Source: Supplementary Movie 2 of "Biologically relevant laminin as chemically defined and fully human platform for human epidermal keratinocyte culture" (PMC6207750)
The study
The authors isolate primary keratinocytes from adult human skin (surgical waste from healthy donors) and grow them on plates coated with single recombinant human laminins, basement membrane proteins, in a chemically defined, animal-free medium (KGM-CD). They compare this with the standard method, co-culture on irradiated mouse 3T3-J2 fibroblast feeder cells.

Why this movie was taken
It is one of three movies made to compare how keratinocytes migrate on two laminins. This one shows single cells on LN-511; the other two show single cells and a colony on LN-421. It is one greyscale transmitted-light view (it looks like phase contrast), with no fluorescent marker, no panels and no printed labels. The file has 49 frames, of which about 21 are distinct, so some are repeats. The frame interval, total duration, scale, donor and passage are not given. The paper does not explain the faint line or the rings in the background.

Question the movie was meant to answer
How do individual keratinocytes move on LN-511, in what kind of path, and do they move separately or together?

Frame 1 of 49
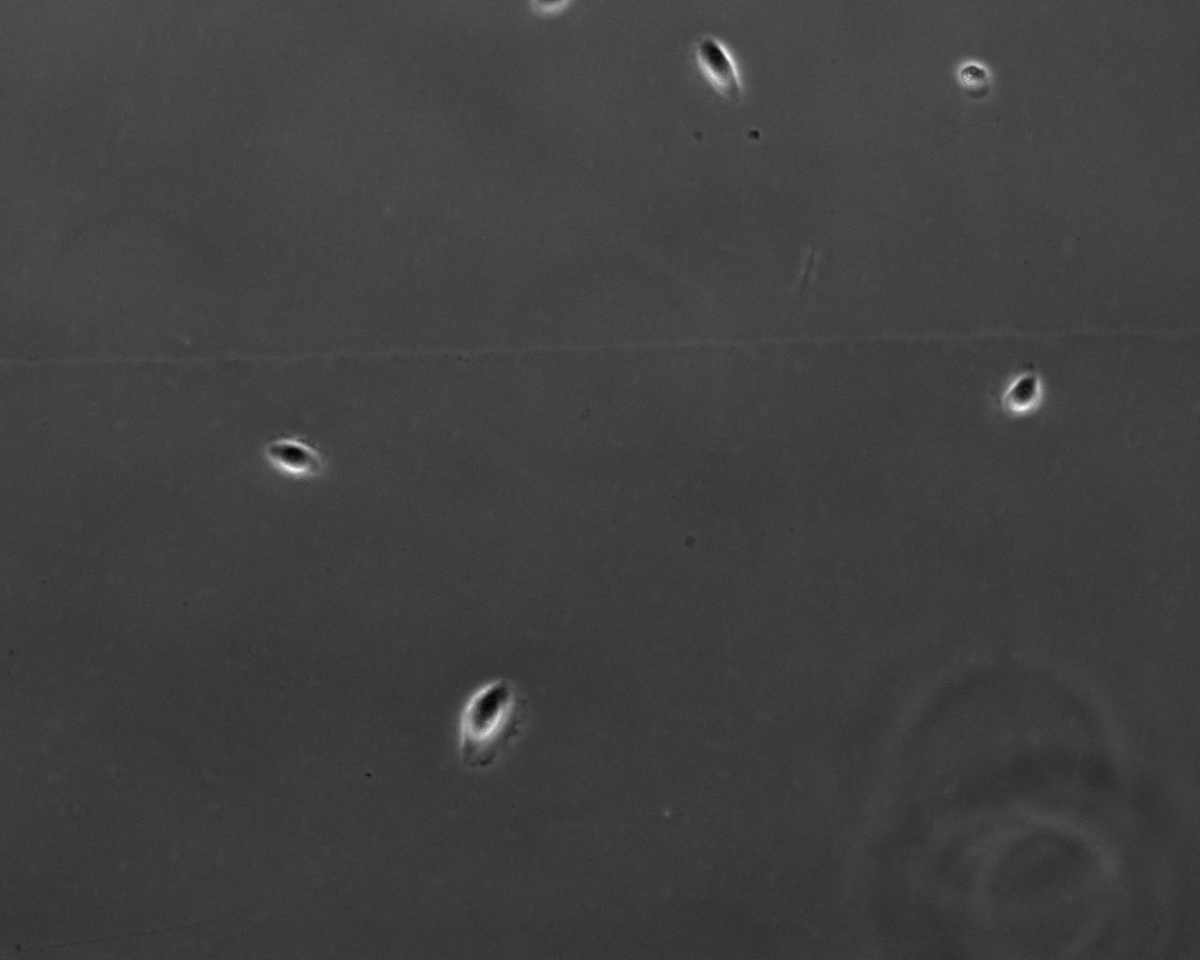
These are human keratinocytes, the epithelial cells of the epidermis, plated so sparsely on LN-511 that each must rely on the matrix rather than on neighbours. In skin, basal keratinocytes sit on a basement membrane containing laminins, including LN-511 and the more abundant LN-332. From other work, they grip LN-511 mainly through integrins α3β1 and α6β4. A migrating keratinocyte pushes out a flat, actin-driven lamellipodium, anchors it through integrins, and pulls its thick, nucleus-containing body along by myosin contraction. The movie tests whether cells on this laminin travel far or linger, hold a direction or turn, and stay apart or join through cadherin contacts.

At the start, six cells are in view, one cut off by the upper edge, and none touch. Most have compact, oval or tapered bodies with bright phase halos, so they are still thick and only partly spread. The lowest cell has gone furthest, with a thin, irregular skirt along one flank and one end, probably a lamella that could become its leading edge. The small round cell near the upper right shows no spreading; it may be weakly attached or dying. Elongation suggests polarity, but a single frame cannot show movement or its direction.

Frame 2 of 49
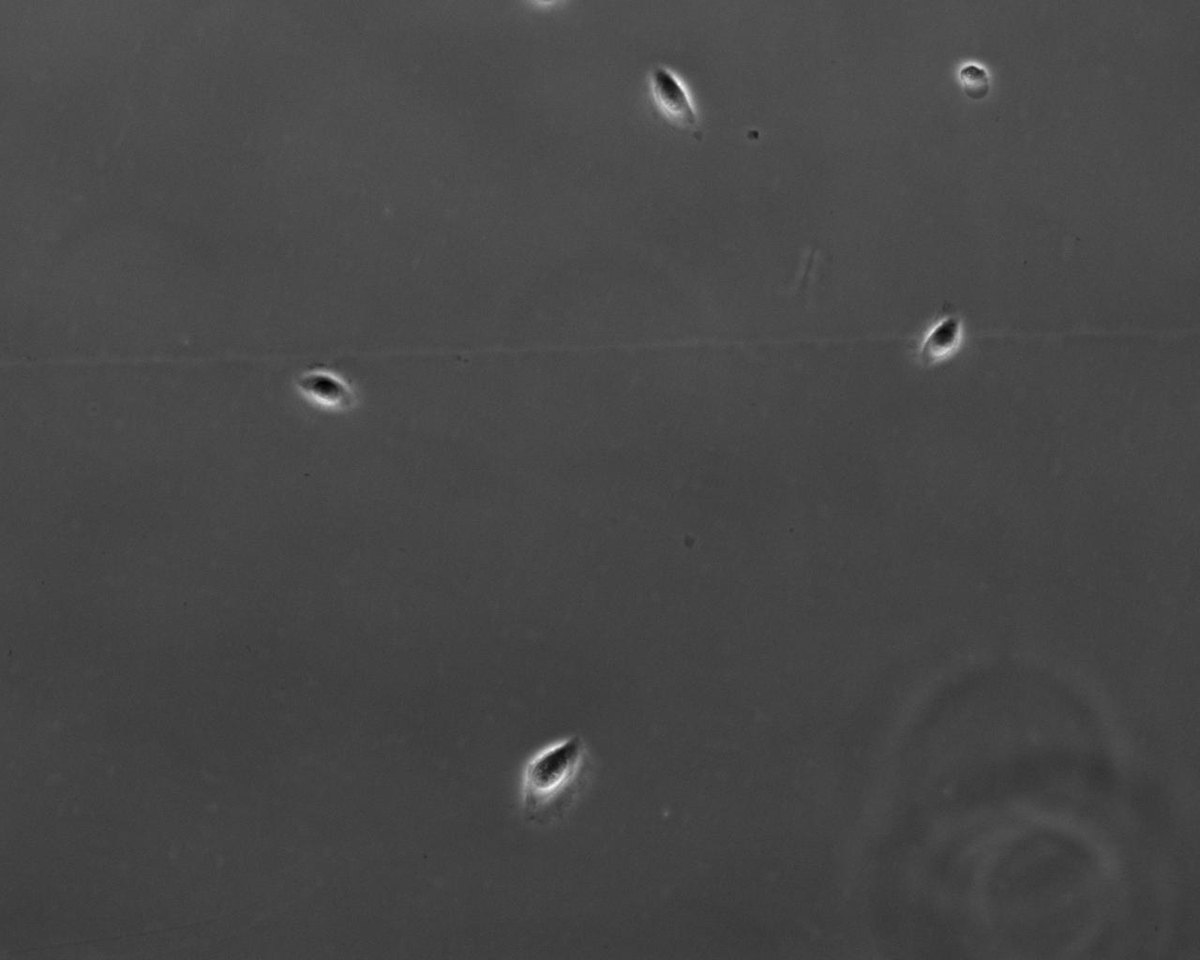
The spread keratinocytes are already crawling, each on its own and broadside to its long axis. Three cells moved roughly a body length and the right cell about one and a half, while the substrate marks stayed put, and their differing directions argue against stage drift or fluid flow.

The lowest cell advanced toward the flank carrying its thin skirt, which supports that skirt being a lamella. Elongation here lies across the path, so the flank, not a tapered end, is the front. The left cell likewise moved toward the side with a faint thin fringe. This resembles the gliding of fish keratocytes, where a wide front of actin polymerisation pulls a transverse cell body. Here, integrins probably grip LN-511 at the front and release at the rear quickly enough for the body to keep up.

The round cell stayed in place, so it is not migrating. No cells touch, and one interval cannot show whether these headings persist.

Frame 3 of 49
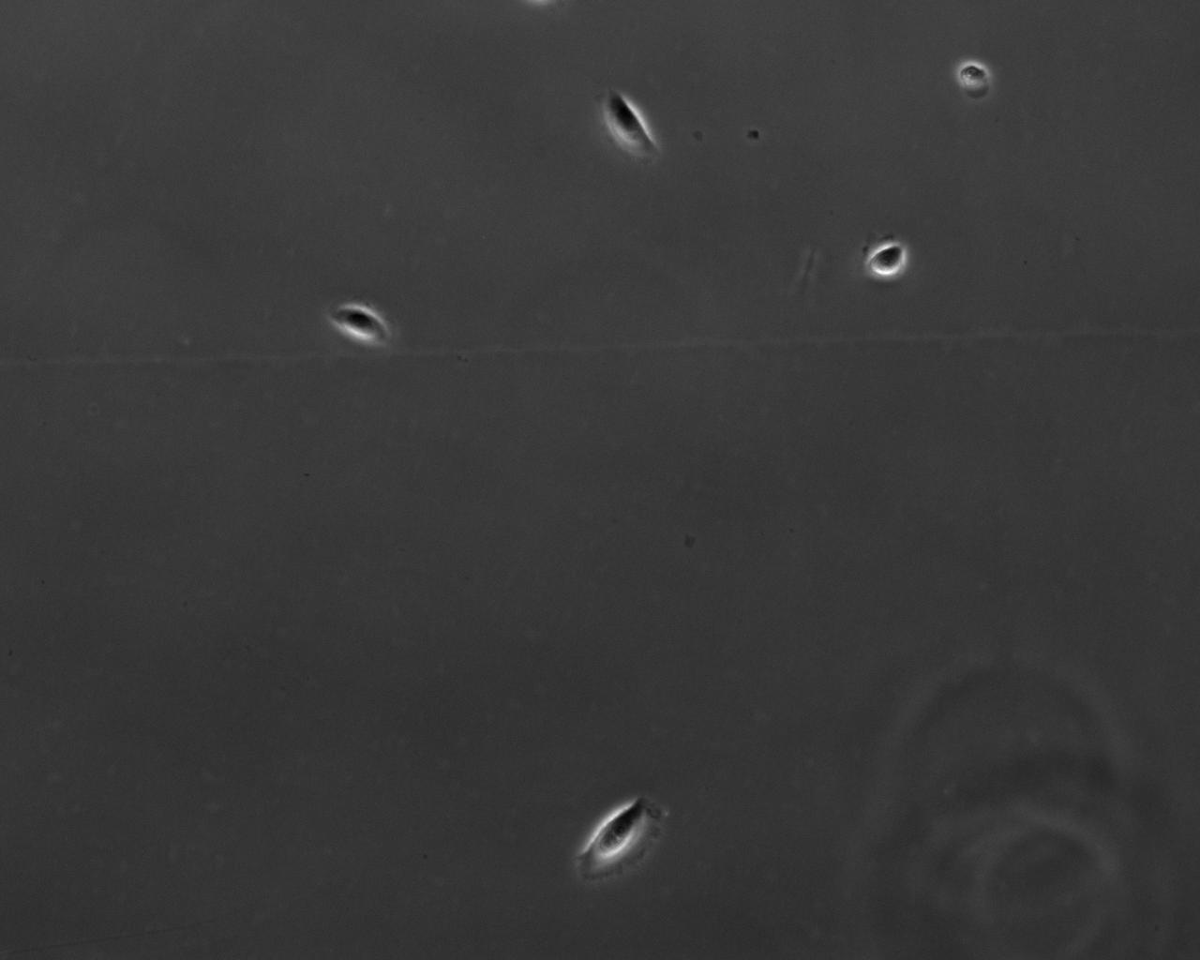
The keratinocytes keep their polarity as they crawl: the lowest cell has advanced about another body length with the same skirted flank in front, and the left cell again moved toward the side where its thin fringe lay. Each front has therefore outlasted one step, probably because Rac-driven actin assembly keeps renewing the lamella while myosin contraction holds the rear in. The lowest cell's lamella now runs along nearly its whole forward flank and the body is more drawn out across the path, which strengthens the keratocyte-like reading. The upper middle cell also glides broadside.

The right cell travelled well over a body length yet became shorter and rounder with a brighter halo, so it is thicker and less spread. A faint fringe remains on its leading side, so it has probably loosened its grip rather than stopped.

The left and right cells have both now crossed the faint line on the substrate, so it is no barrier. The round cell is still stationary, and no cells touch.

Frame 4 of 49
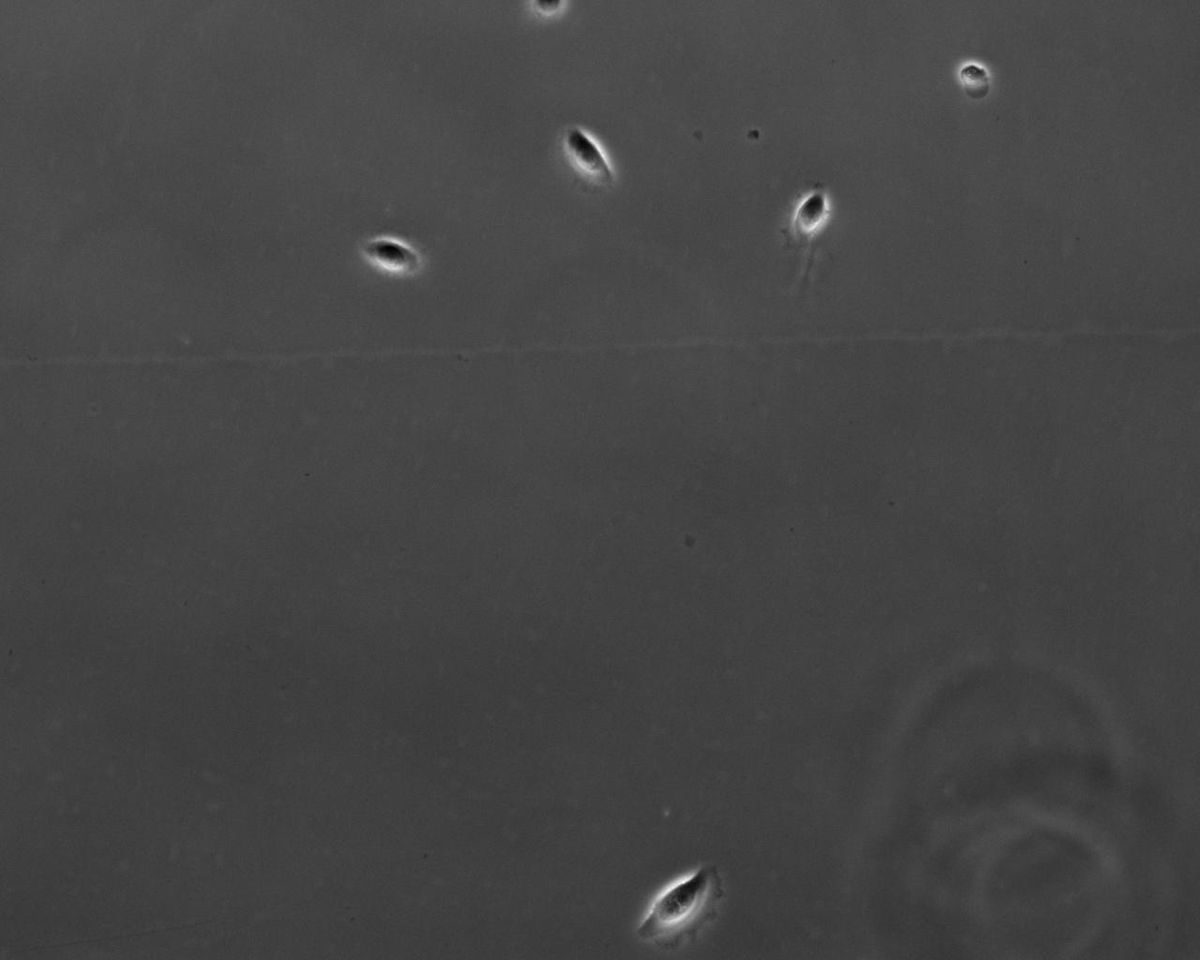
The right keratinocyte has re-spread without stopping: it travelled more than a body length toward the side where its fringe lay, and its body lengthened again across the path. That supports the earlier idea that rounding was a brief loosening of grip, with the front still active; integrins have probably re-engaged LN-511 over a wider area. Small irregular protrusions now flank it. The faint streaks beside its lower end were there before it arrived, so they cannot be taken as retraction fibres it has just pulled out.

The lowest cell advanced about another body length behind the same lamella, while the left and upper middle cells again glided broadside. Such steady headings suggest stable internal polarity that does not depend on neighbours.

The left, upper middle and right cells are now closer together, but a wide gap remains, so crossing paths explain this as well as attraction does. The round cell has still not moved.

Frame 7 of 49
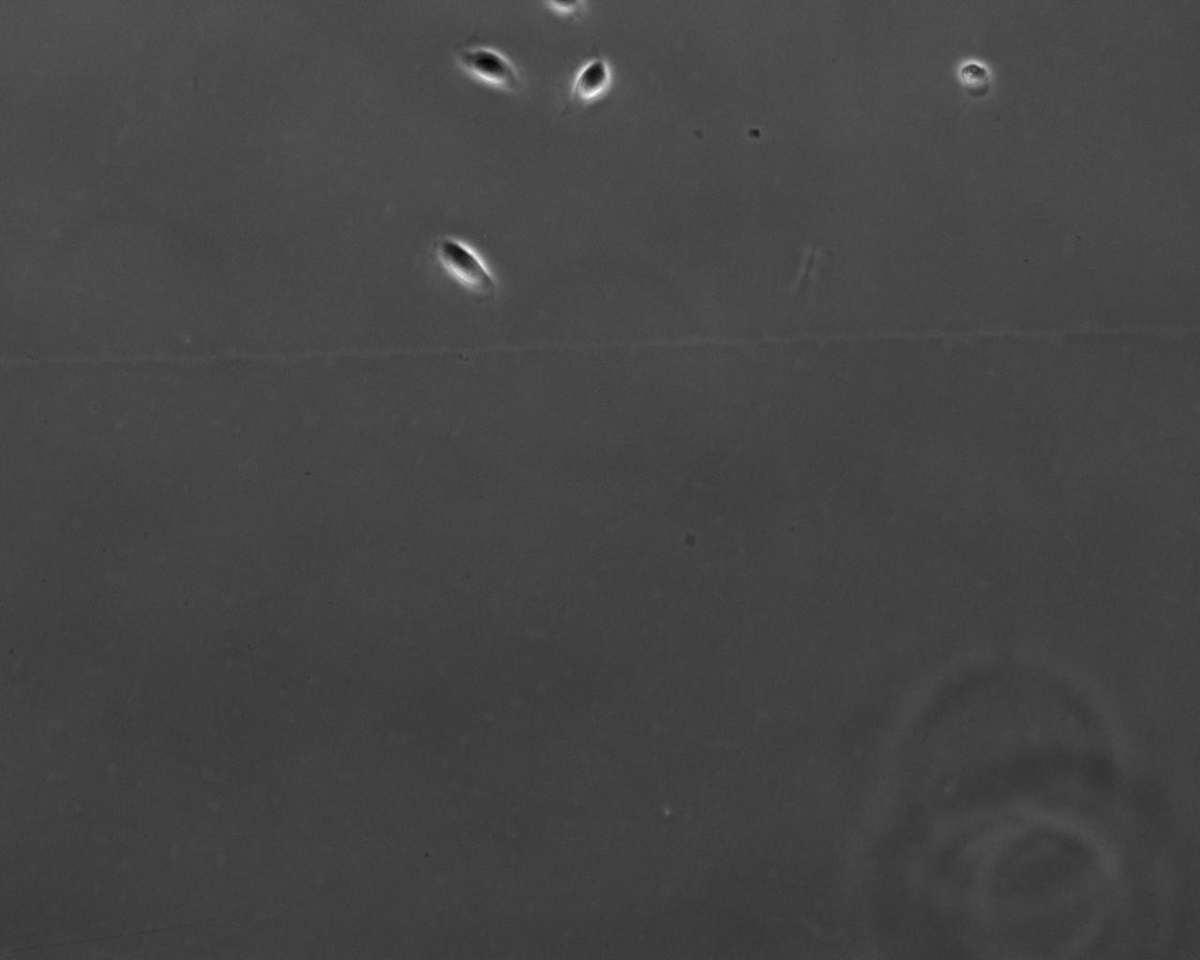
The keratinocytes keep gliding broadside, and two have passed each other like strangers: the left cell and the upper middle cell came within about a body length, then separated with little change of heading. That supports crossing paths over attraction, although without contact, cadherin adhesion was never tested.

The left cell ran almost straight, covering roughly a body length per step. The right cell was fastest and its path bent gently, with its body axis appearing to tilt to match. A slightly uneven front, with actin assembly or adhesion stronger at one end, probably produces such an arc while polarity stays intact. The faint streaks stayed behind on the substrate as that cell left.

The lowest cell crawled out of view. The cell at the upper edge slipped nearly out and then partly returned, so not every cell holds a heading; too little of it shows to see whether it reversed or curved. The left and right cells now approach each other without touching, and the round cell remains stationary.

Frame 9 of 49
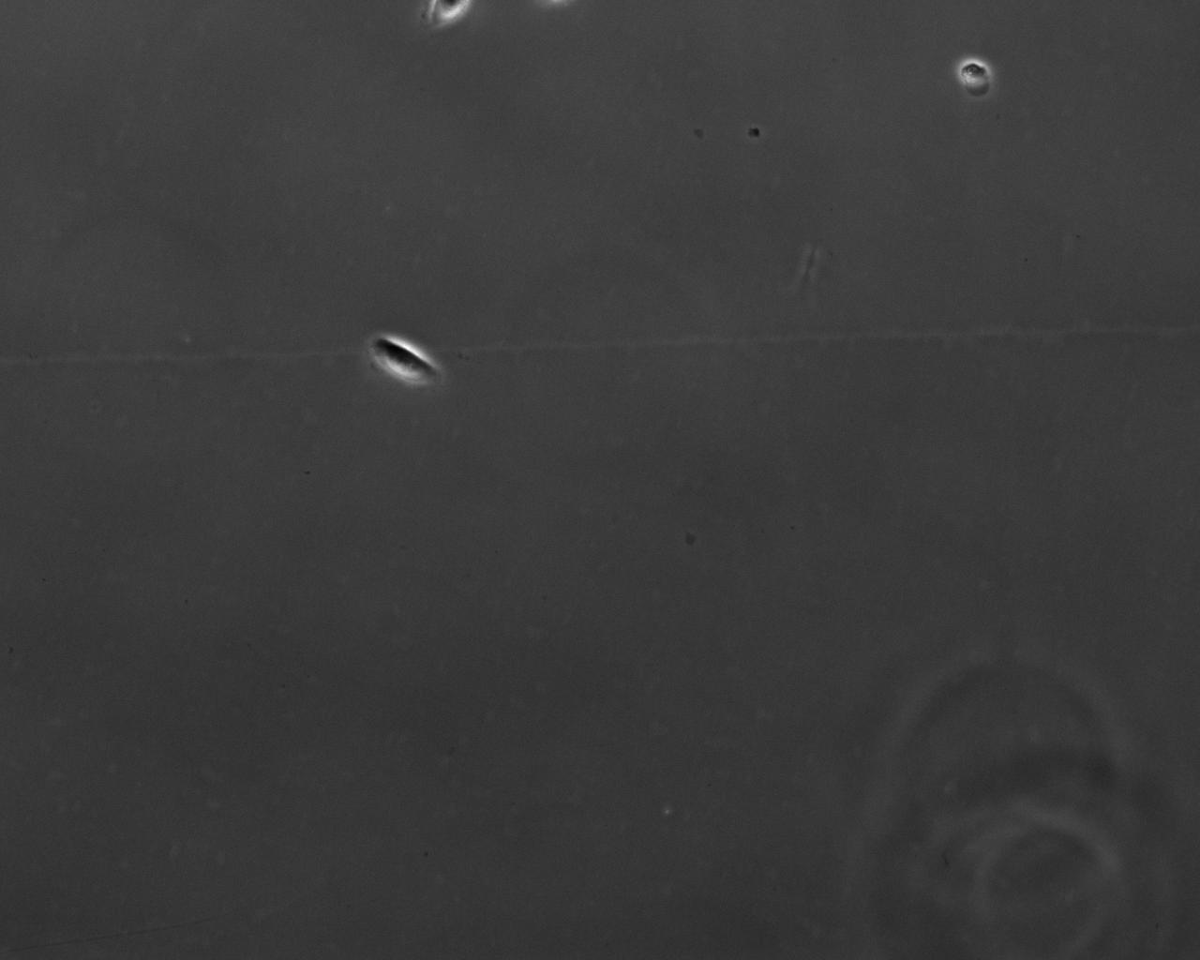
Even at close range, these keratinocytes do not settle into a pair. The right and left cells converged until their bodies were nearly or actually touching at the upper edge, right beside the cell that has lingered there, and a step later the right cell had glided on with its heading and broadside posture largely intact. If they touched, no lasting cadherin junction formed, probably because the encounter was too brief for nascent contacts to mature against the pull of active lamellae. The right cell also showed no clear recoil, so contact inhibition of locomotion gets little support here. The left cell left over the edge, so its response cannot be followed, while the lingering cell kept its place.

The upper middle cell, now alone below them, moved about three quarters of a body length per step and is straddling the faint line without slowing. Its long axis swung by roughly 15 degrees, in step with a gradual bend in its path over recent steps, so it stayed broadside. One end of its front has probably been advancing slightly faster than the other, turning body and heading together.

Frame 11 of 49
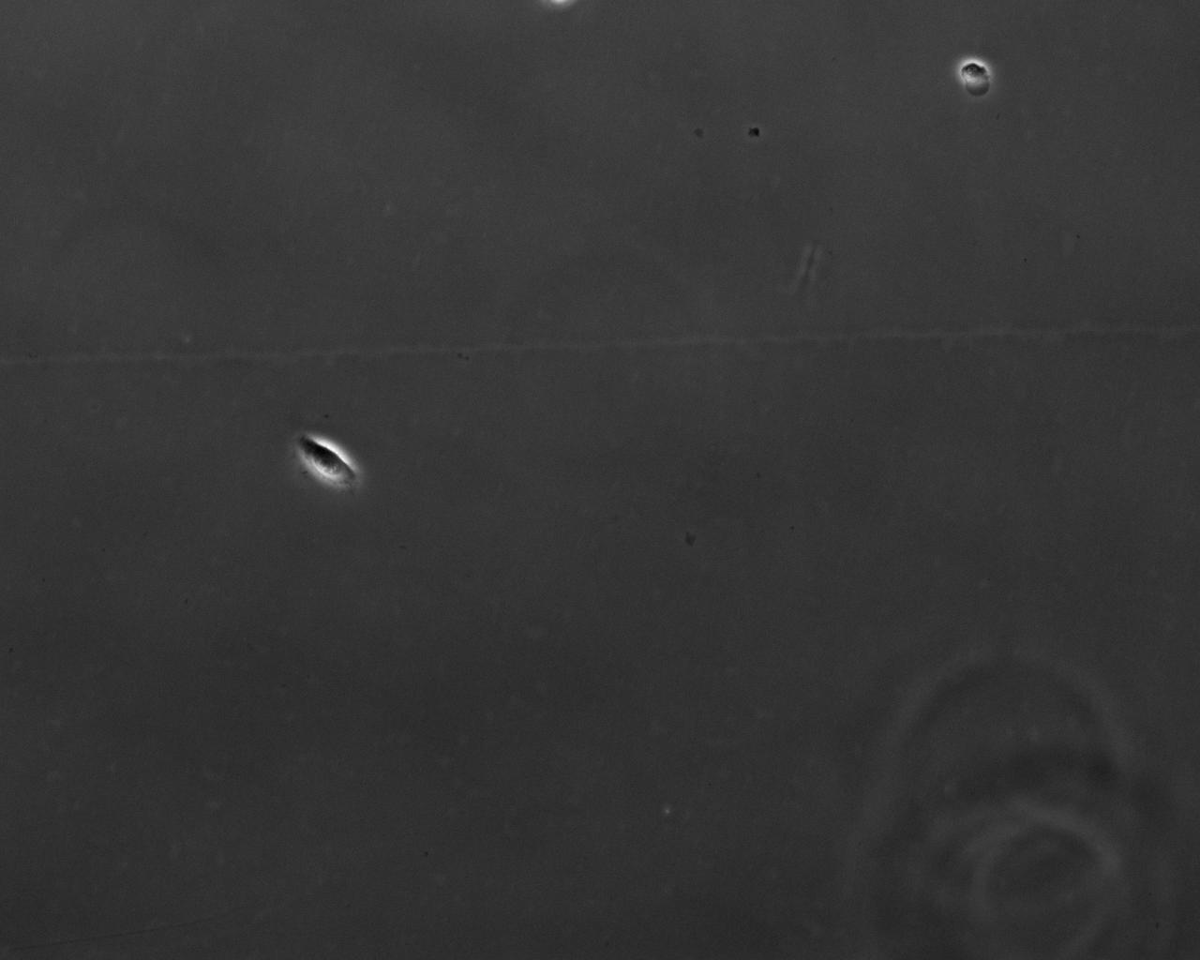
The upper middle keratinocyte holds its course with no other cell nearby, so its polarity persists without guidance from neighbours. It cleared the faint line in one step and kept going in nearly the same direction, covering somewhat under a body length per step and slightly more in the second. The line neither slowed nor redirected it, so contact guidance along that feature is unlikely.

Its long axis has almost stopped rotating and lies close to right angles with its path, and the path has straightened, which fits a front now advancing about evenly from end to end. The sharp bright halo marks its rear edge, while its forward side looks softer. This fits a thick body carried behind a thinner lamella, with adhesions to LN-511 probably turning over as fast as new ones form.

The right cell has left over the upper edge, so its earlier encounter cannot be followed further. The sliver still visible there lies where the lingering edge cell has been from the start, so it is most likely that same cell, which is not travelling. The round cell remains in place.

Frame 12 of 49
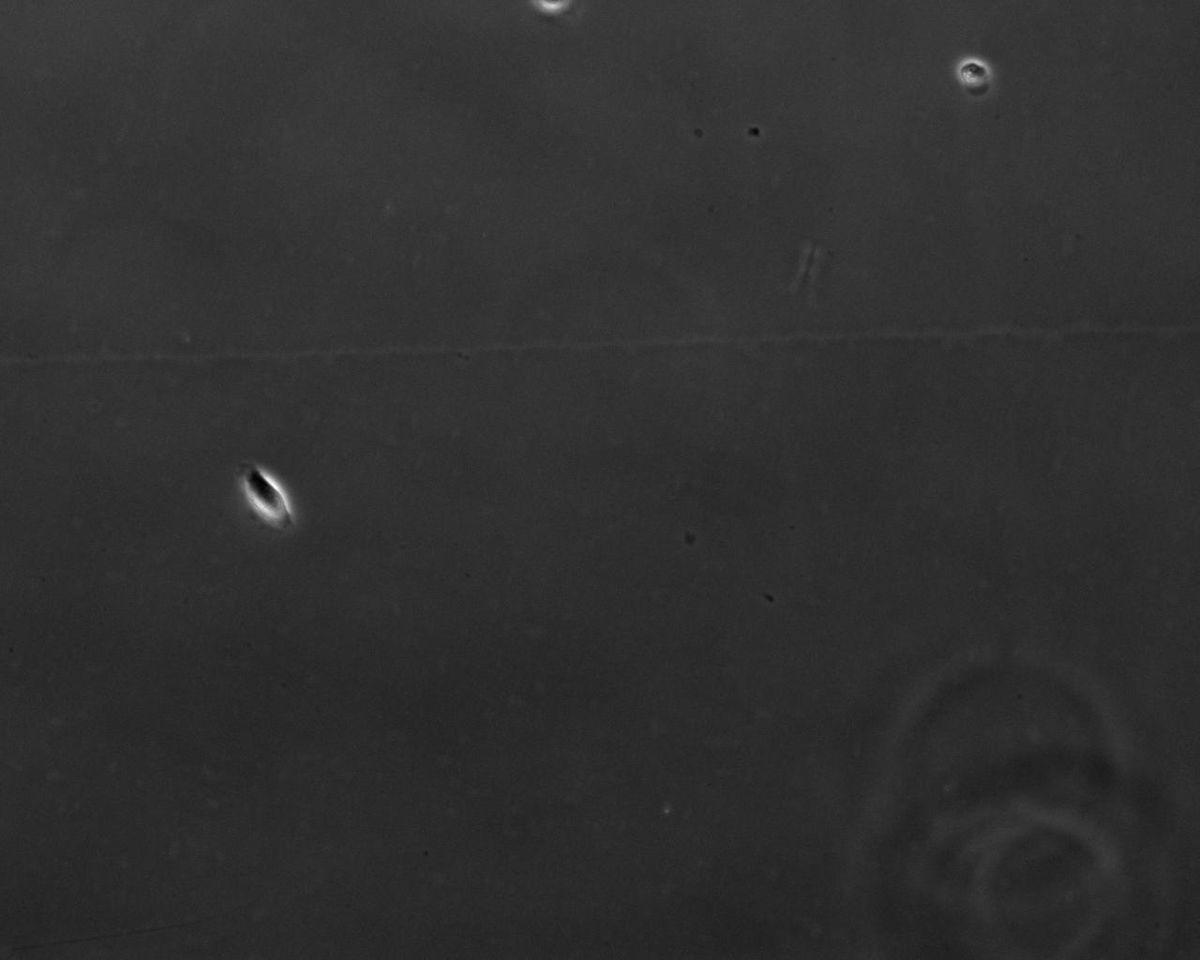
The remaining keratinocyte is turning gently while keeping its front. It again travelled just under a body length, broadside, but its path bent by roughly twenty degrees and its long axis swung by about ten to fifteen degrees because one end advanced further than the other. This turn is opposite to its earlier slow bend, so the cell is not locked into one curve. Actin assembly or LN-511 adhesion has probably become stronger at what is now the faster end, steering the cell without any rebuilding of polarity. With no neighbour nearby, the bend most likely arises within the cell, although an unseen difference in coating is possible.

Its leading side now has a brighter halo and no broad lamella is resolved, so the cell may be slightly thicker and less spread at the front. It kept its pace, so any loss of grip is minor.

More of the cell at the upper edge has come into view, rounded and bright, but too little shows to establish its heading. The round cell remains unspread and in place.

